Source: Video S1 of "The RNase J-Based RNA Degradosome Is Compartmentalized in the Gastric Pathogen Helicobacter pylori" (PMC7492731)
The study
The authors ask where in the cell the RNA-degrading machine of this spiral-shaped stomach bacterium is found. Its two proteins are the ribonuclease RNase J and the RNA helicase RhpA. They use cell fractionation and fluorescence microscopy.

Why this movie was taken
It follows RNase J over time in live bacteria; a companion movie shows fixed bacteria as a control. The strain is B128, with RNase J fused at its C-terminus to GFP (GFPmut2), made from the native promoter in place of the normal copy. It is a single panel overlaying phase contrast (grey; bacteria appear dark) and GFP (green, RNase J). Many bacteria are in view, singly and in clumps. The text gives one image every 6 s for 3 min; the printed clock runs from 00:00:00 to 00:01:24 in the frames supplied, so the exact interval is unsure. Scale bar 2 µm. In the last supplied frame the lower part is black, with no image data.

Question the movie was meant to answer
How is the RNase J-GFP signal arranged in live cells, and does its position change over time?

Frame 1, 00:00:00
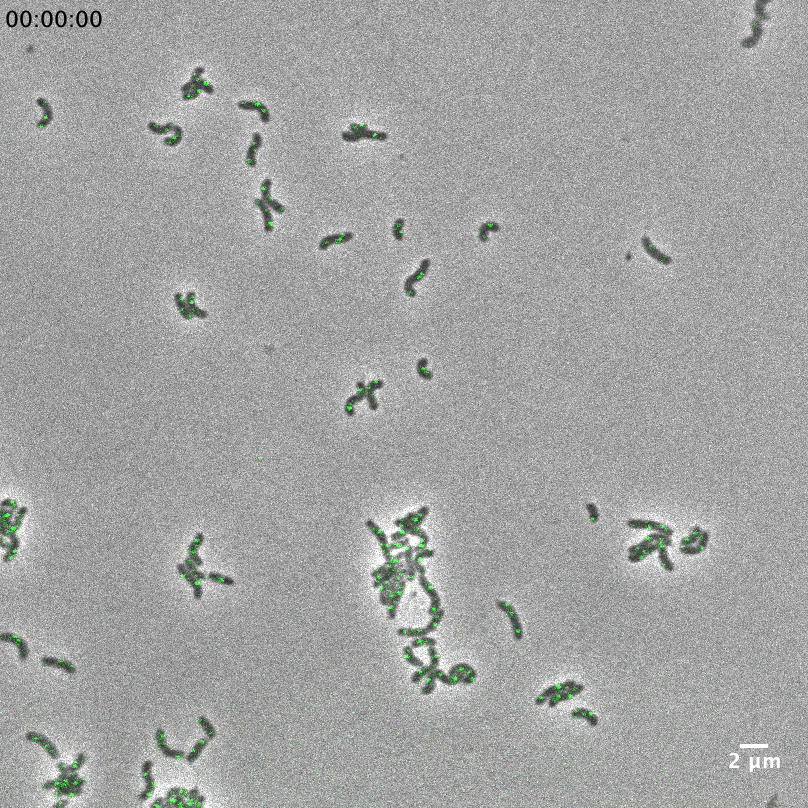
Each bacterium must continually destroy old mRNA so that new transcripts can change which proteins it makes. In *H. pylori*, RNase J does much of this work, cutting RNA and digesting it from the 5′ end, while its partner, the helicase RhpA, opens folded RNA that would block the nuclease. Earlier work found this pair associated with translating ribosomes (PMC5874925). With no nucleus to separate transcription, translation and decay, the cell could organise decay by where it holds the machine: in *E. coli*, RNase E is tethered to the inner membrane, whereas in *Caulobacter* it forms condensates with RNA. The movie asks which kind of arrangement RNase J adopts, and whether it is fixed or moving.

At the start, RNase J is not evenly spread: the short, curved cells, alone or in clumps, carry discrete foci, one to three resolved in most single cells. They lie along the body and at some poles, with no preference for poles: about a third lie near a cell end, roughly that region's share of cell area. Nor do they hug the cell outline, but this does not argue against the membrane, because membrane above and below projects onto the middle of so thin a cell. Foci vary in number and brightness, and a few cells show almost none, perhaps from low expression or focus. Native-promoter expression argues against overproduction, but GFPmut2 can weakly dimerise and might promote clustering. One frame cannot show whether the foci persist or move.

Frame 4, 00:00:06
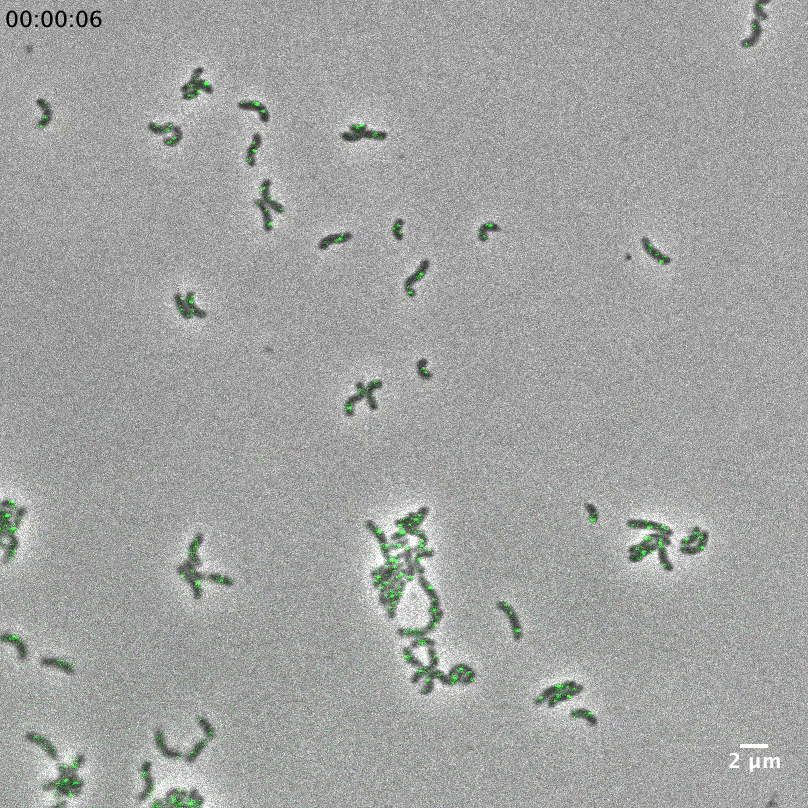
RNase J stays clustered over these seconds, and its clusters mostly keep their places. The bacteria neither swim nor shift appreciably. The lone short cell between the large clump and the branched group keeps a focus near one pole, and the curved cell below it keeps its polar focus. Across the field, about 95% of the brightest foci are found again within 0.2 µm, and about three quarters of the dimmer ones. Some dim foci brighten, fade or seem to appear elsewhere along the body, but fixed bacteria in the companion movie lose and gain dim foci about as often, so this need not be protein moving.

Any real change this fast could not come from new synthesis, because GFP takes minutes to mature; it would have to be existing protein regrouping. Free RNase J-GFP should cross such a small cell in about a second or less, so a focus that lasts for seconds suggests a large or loosely anchored assembly, perhaps on ribosomes or at the membrane.

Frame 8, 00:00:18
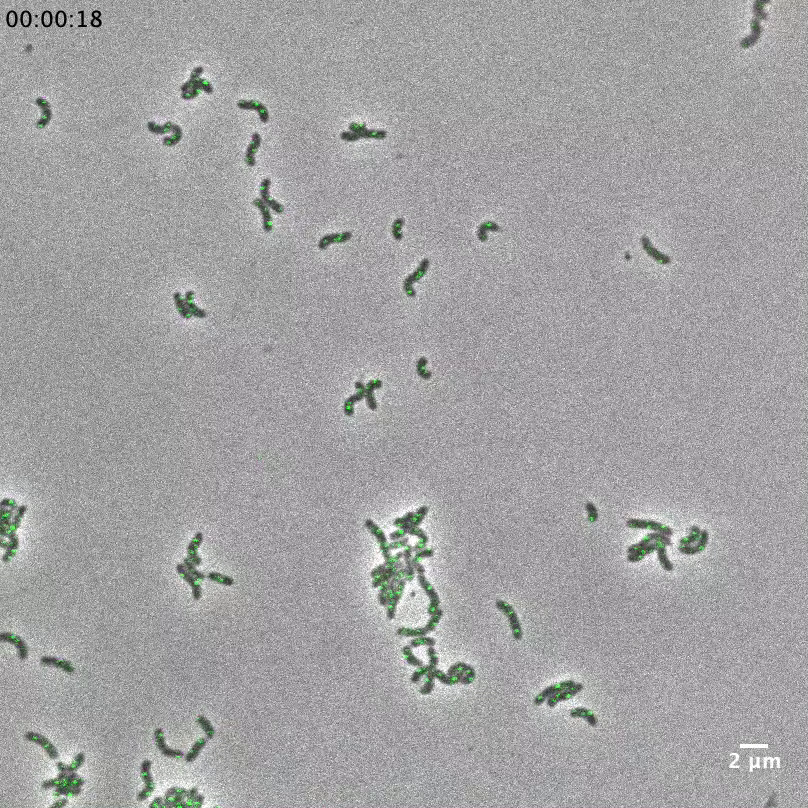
RNase J remains gathered in discrete foci, and the strongest sites have now been stable for about 18 s. The lone short cell keeps its focus near the same pole throughout, as does one arm of the cross-shaped group above. In the curved cell below the lone one, the focus near one pole persists at full contrast, while two weaker foci in its other half change in strength but return at the same sites, so the change there is in brightness rather than position.

A persistent focus need not hold the same molecules: RNase J could bind and leave while the assembly stays put. Polar sites may last because they are anchored at the membrane, or because the nucleoid crowds large RNA-bound assemblies out; the movie cannot separate these. Foci have become dimmer and slightly broader in nearly all cells together, and those in fixed bacteria do the same, so this shared fading is an imaging effect rather than RNase J leaving its clusters. It removes many of the dimmest foci from view.

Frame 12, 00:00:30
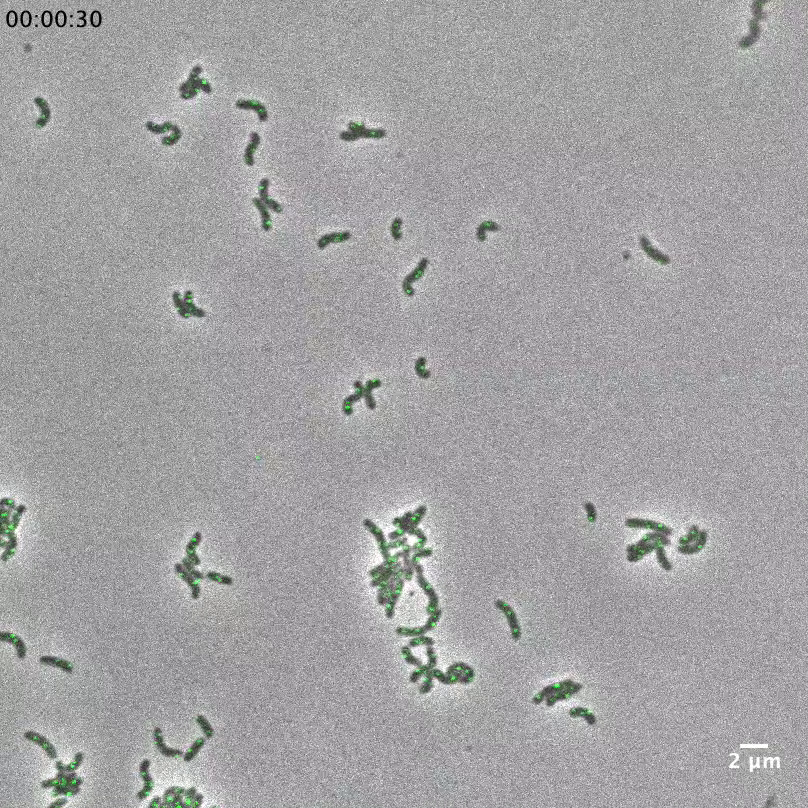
RNase J still sits in local assemblies rather than redistributing through the cytoplasm, and its strongest sites have been stable for about half a minute. The lower arm of the cross-shaped group keeps its bright focus, and the curved cell below the lone one keeps its polar focus. Foci neither travel steadily along a cell nor visibly merge, and there is no pole-to-pole oscillation of the kind MinD makes in *E. coli*. Strong foci stay within about 0.1 µm of where they began, scarcely more than in fixed bacteria, so any jostling is at the limit of what the images resolve.

Because bacterial mRNAs often last for minutes, a focus could stay with the same RNA or ribosome cluster throughout; a membrane anchor would also fit. Almost every focus has now dimmed by about 40% and blurred, and foci of intermediate strength are often hard to pick out. Foci in fixed bacteria dim by about 30% over the same images, so photobleaching, focus or display accounts for most of this, and it need not mean that RNase J is dispersing.

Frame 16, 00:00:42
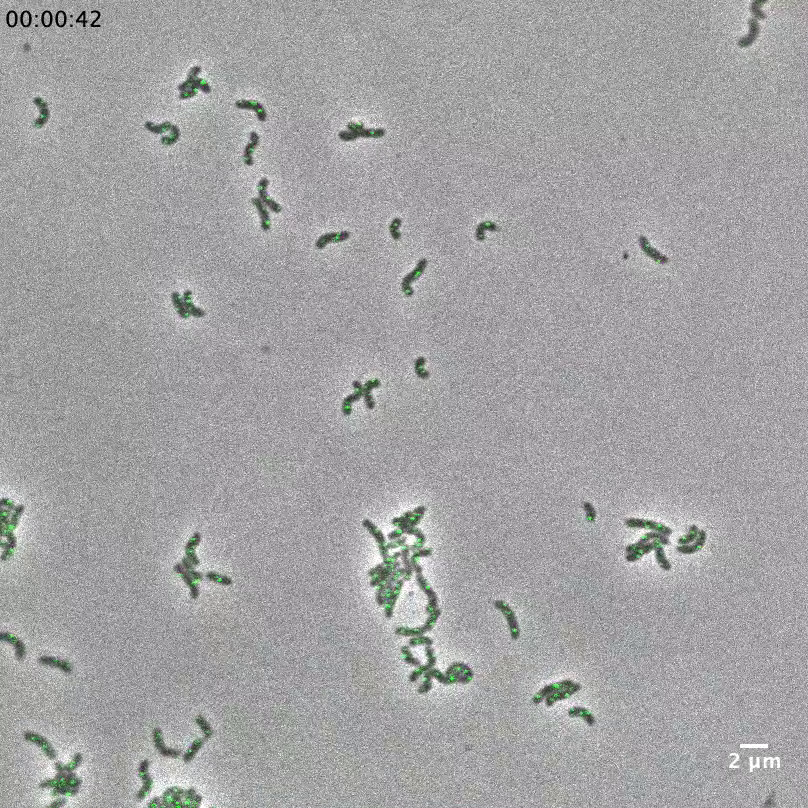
RNase J remains concentrated at local sites, and the strongest have now lasted about 42 s. The lower arm of the cross-shaped group and the curved cell below the lone one keep their foci at the same ends. The lone short cell's polar focus looks a little stronger again, but foci across the field recover slightly together, so this is more likely a small focus or display change than RNase J returning to that pole. Bleaching alone would not reverse.

This persistence narrows the options. In *E. coli*, freely moving polysomes would probably wander a micrometre or more in this time, so a ribosome cluster alone fits less well than I suggested unless it is confined. RNase J may sit on a membrane anchor or in a large assembly crowded into the pole, although molecules refilling one site would look the same.

Weaker foci, as in the packed group beside the curved cell, still change in strength without a common direction. The cells share only a tiny drift, so they are not swimming.

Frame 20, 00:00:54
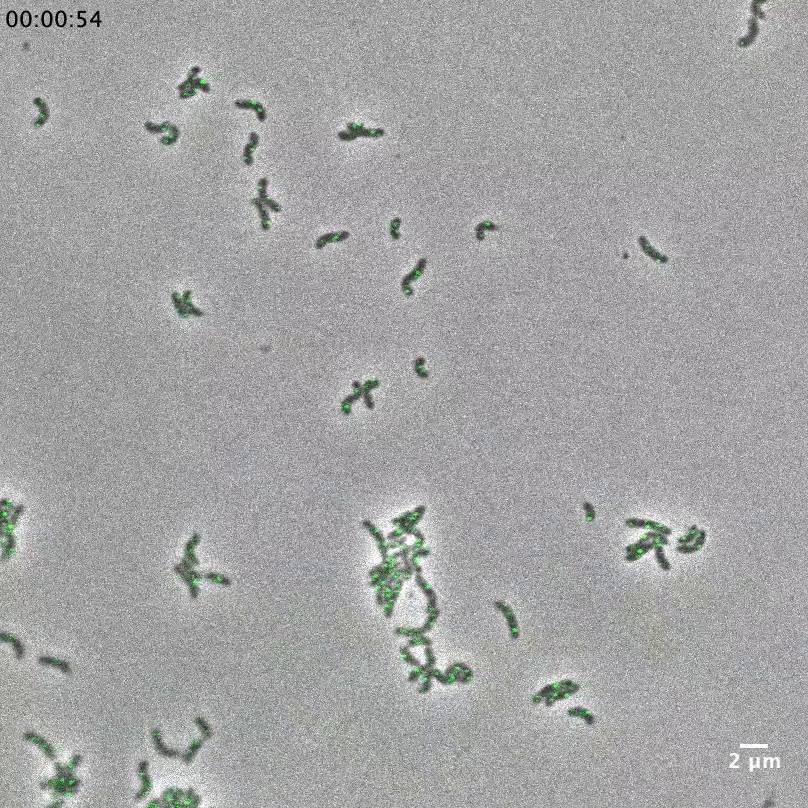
RNase J keeps its arrangement: local assemblies persist, with no net redistribution. The strongest foci have now stayed at the same sites for about 54 s: the lower arm of the cross-shaped group and the lower ends of the lone short cell and the curved cell below it each still hold one. Weaker foci along the cell bodies and in the clumps vary from moment to moment, with no lasting trend that rises above signal noise.

One refinement to my membrane-anchor idea: attachment to the membrane alone would not fix a site. In *E. coli*, membrane-bound RNase E still diffuses sideways and would probably explore much of a cell this size in a minute. Lasting foci therefore suggest something further, such as RNase J clustering with RNA, RhpA or ribosomes, or a pole that traps the complex. Blocking transcription with rifampicin would test the RNA contribution: RNA-dependent foci should dissolve as mRNA disappears.

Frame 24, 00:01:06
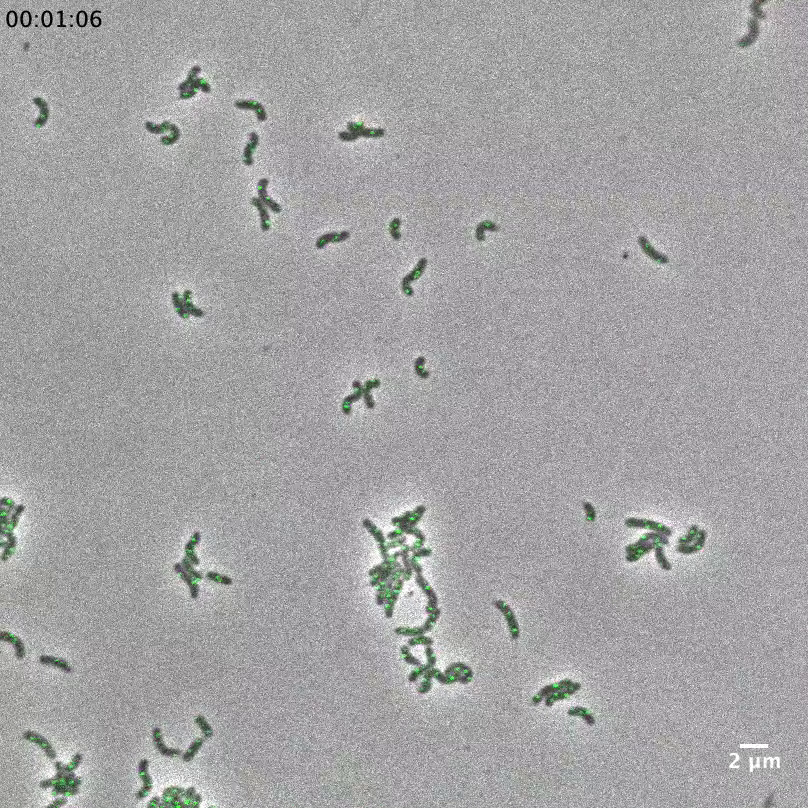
RNase J stays in the same local assemblies, with no visible redistribution. The lower arm of the cross-shaped group, the lone short cell and the curved cell below it keep their foci at the same ends, now for about 66 s. Weaker foci in the large clump and in the branched group near the lone cell blurred and then sharpened as the cell outlines did, so focus explains part of their flicker.

Holding the enzyme at a few sites need not leave RNA elsewhere unprocessed. At mobilities measured for mRNA in other bacteria, a transcript could probably cross a cell this small within a minute, well within many mRNA lifetimes, and so meet a stationary assembly. GFP reports where the protein is, not where it cuts RNA, so foci could be sites of decay or reserves of less active enzyme. Labelling RNA alongside RNase J would help test this.

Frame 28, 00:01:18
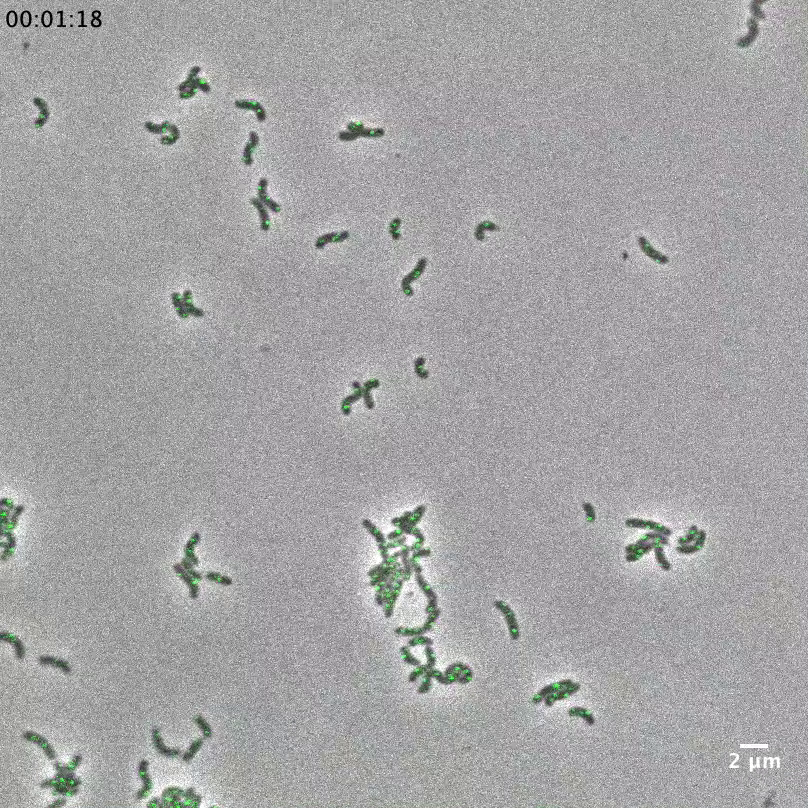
RNase J did not visibly rearrange over this interval. The lower arm of the cross-shaped group, the lone short cell and the curved cell below it keep their foci at the same ends, now for about 78 s. Weaker foci in the large clump still change with no lasting direction, and nothing suggests that the enzyme is dispersing or gathering at one pole.

This stillness has another possible cause: the cytoplasm itself. In *E. coli* and *Caulobacter*, large particles move far less when metabolism falls, because the cytoplasm becomes glass-like. *H. pylori* needs low oxygen, so imaging could have slowed these cells, and large RNase J assemblies might then stay put without a dedicated anchor. The cells' failure to swim does not establish this, since mounting may hold them in place. Tracking an inert particle of similar size under the same conditions would separate general slowing from specific tethering.

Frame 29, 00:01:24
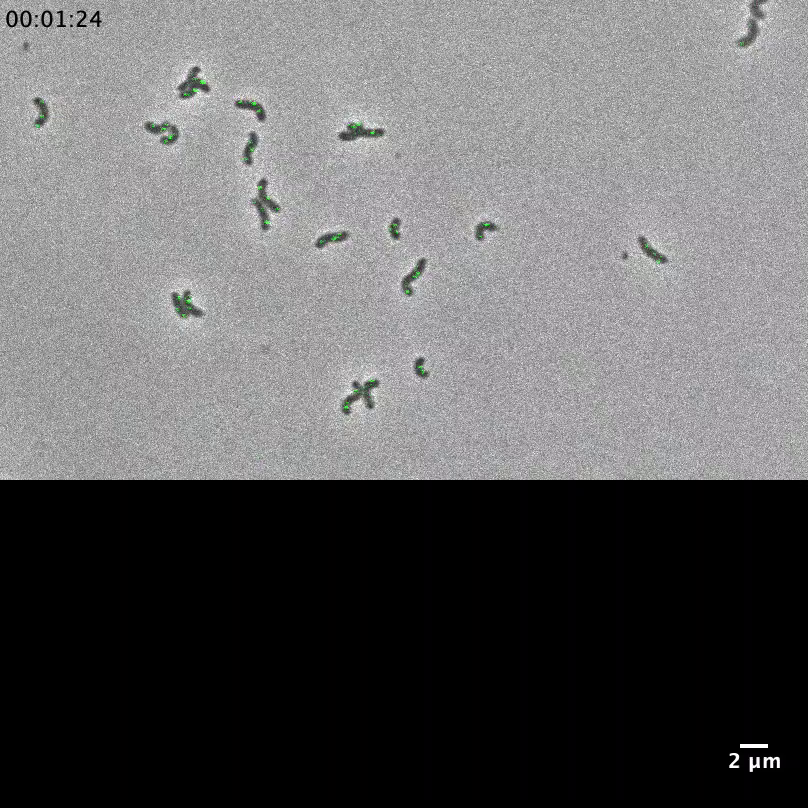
RNase J keeps its local arrangement in the cells that can still be followed. The lower arm of the cross-shaped group has now held its focus for about 84 s. The curved cell above it keeps foci at its lower end and mid-body, so lasting sites are not only polar, which weakens pole trapping as a general explanation. The lone short cell and the large clump lie in the missing image area, so their foci cannot be assessed.

Foci in the surviving cells are sharper again, and this is informative. All 44 of their brighter sites from the opening seconds reappear within about 0.2 µm, including intermediate foci that had been indistinct since about 00:00:30, such as those at the junction and upper arm of the cross-shaped group. Most of those assemblies had therefore probably not dissolved or moved; they had faded from view. Only the dimmest foci remain uncertain.

The movie thus supports mostly stationary clusters and no directed redistribution. In other bacteria, 84 s is a sizeable part of many mRNA lifetimes; if these cells are active, lasting foci probably exchange transcripts. Photobleaching single foci would test protein exchange. *H. pylori* divides over hours, so this window cannot show how foci form or are inherited.

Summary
RNase J, with its helicase partner RhpA, degrades mRNA in *H. pylori*, letting the cell replace old messages with new ones. In this movie, native-level RNase J-GFP is concentrated from the start (00:00:00) in discrete foci, one to three resolved in most single cells, along the body and at some poles but without favouring poles. By 00:00:18 the brightest foci had kept their places. At 00:00:42 and 00:01:06 the lower arm of the cross-shaped group, the lone short cell and the curved cell below it still held theirs. By 00:00:30 foci had dimmed and blurred together, as they also do in fixed bacteria, and many weaker ones became indistinct. At 00:01:24 the surviving upper cells looked sharper, and all their brighter starting sites were occupied. No focus clearly travelled, and RNase J neither dispersed nor oscillated between poles.

Free protein would spread through such a cell in about a second, so RNase J is probably held in large or anchored assemblies whose molecules may still exchange. Candidates are RNA-bound clusters, membrane-attached complexes, or particles slowed by a quiet cytoplasm. Other work describes clusters of up to 20 RNase J molecules at the inner membrane (PMC10700544). In *E. coli*, by contrast, RNase E clusters at the membrane are short-lived (PMC8546579). The movie does not show where RNA is cut.

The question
Largely. The arrangement is clear: RNase J-GFP forms foci in most live cells, visible in every frame, so fixation does not create them, although GFPmut2 could still promote clustering. The images cannot prove membrane association: foci lie no nearer the outline than chance, but membrane above and below projects onto the middle of such thin cells. Position over time: strong foci stay within about 0.1 µm of their sites, scarcely more than in fixed bacteria, as comparing 00:00:00, 00:00:18, 00:00:42 and 00:01:06 shows; 00:01:24 confirms this for the surviving cells. Dim foci vary somewhat more in strength than equally bright foci in fixed cells, but focus, noise and the fixed cells' greater diffuse signal prevent a firm claim that RNase J is moving. The clock gives each time to two different images; if the stated 6 s between images is right, the movie spans nearly 3 min and all durations about double.

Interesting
1. Lasting foci occur at mid-body as well as at poles, as in the curved cell above the cross-shaped group (00:00:00 to 00:01:24), and in single cells foci near the ends are no commoner than area predicts. RNase J could occupy gaps between nucleoids or a future division site. The persistence is fairly sure, the explanation a guess. Staining DNA and labelling FtsZ would test it.

2. RNase J signal differs between cells: the chain cut off by the upper right edge has about a third of the signal of most cells. It still shows several foci at 00:00:06; these then fade, and one weak focus is clear at 00:01:24. Expression or physiological state could vary, but this chain also looks blurred, so I have low confidence. Z-stacks with a constitutive second reporter would test it.

3. Strong foci stay visible throughout while weak ones come and go, which might suggest two kinds of assembly. The return of intermediate foci to their old sites at 00:01:24 argues that most are lasting too, leaving only the dimmest as possible transient clusters. Confidence in a second, transient kind is low. Faster single-particle tracking, compared with fixed cells and repeated after rifampicin, would test this and any dependence on RNA.

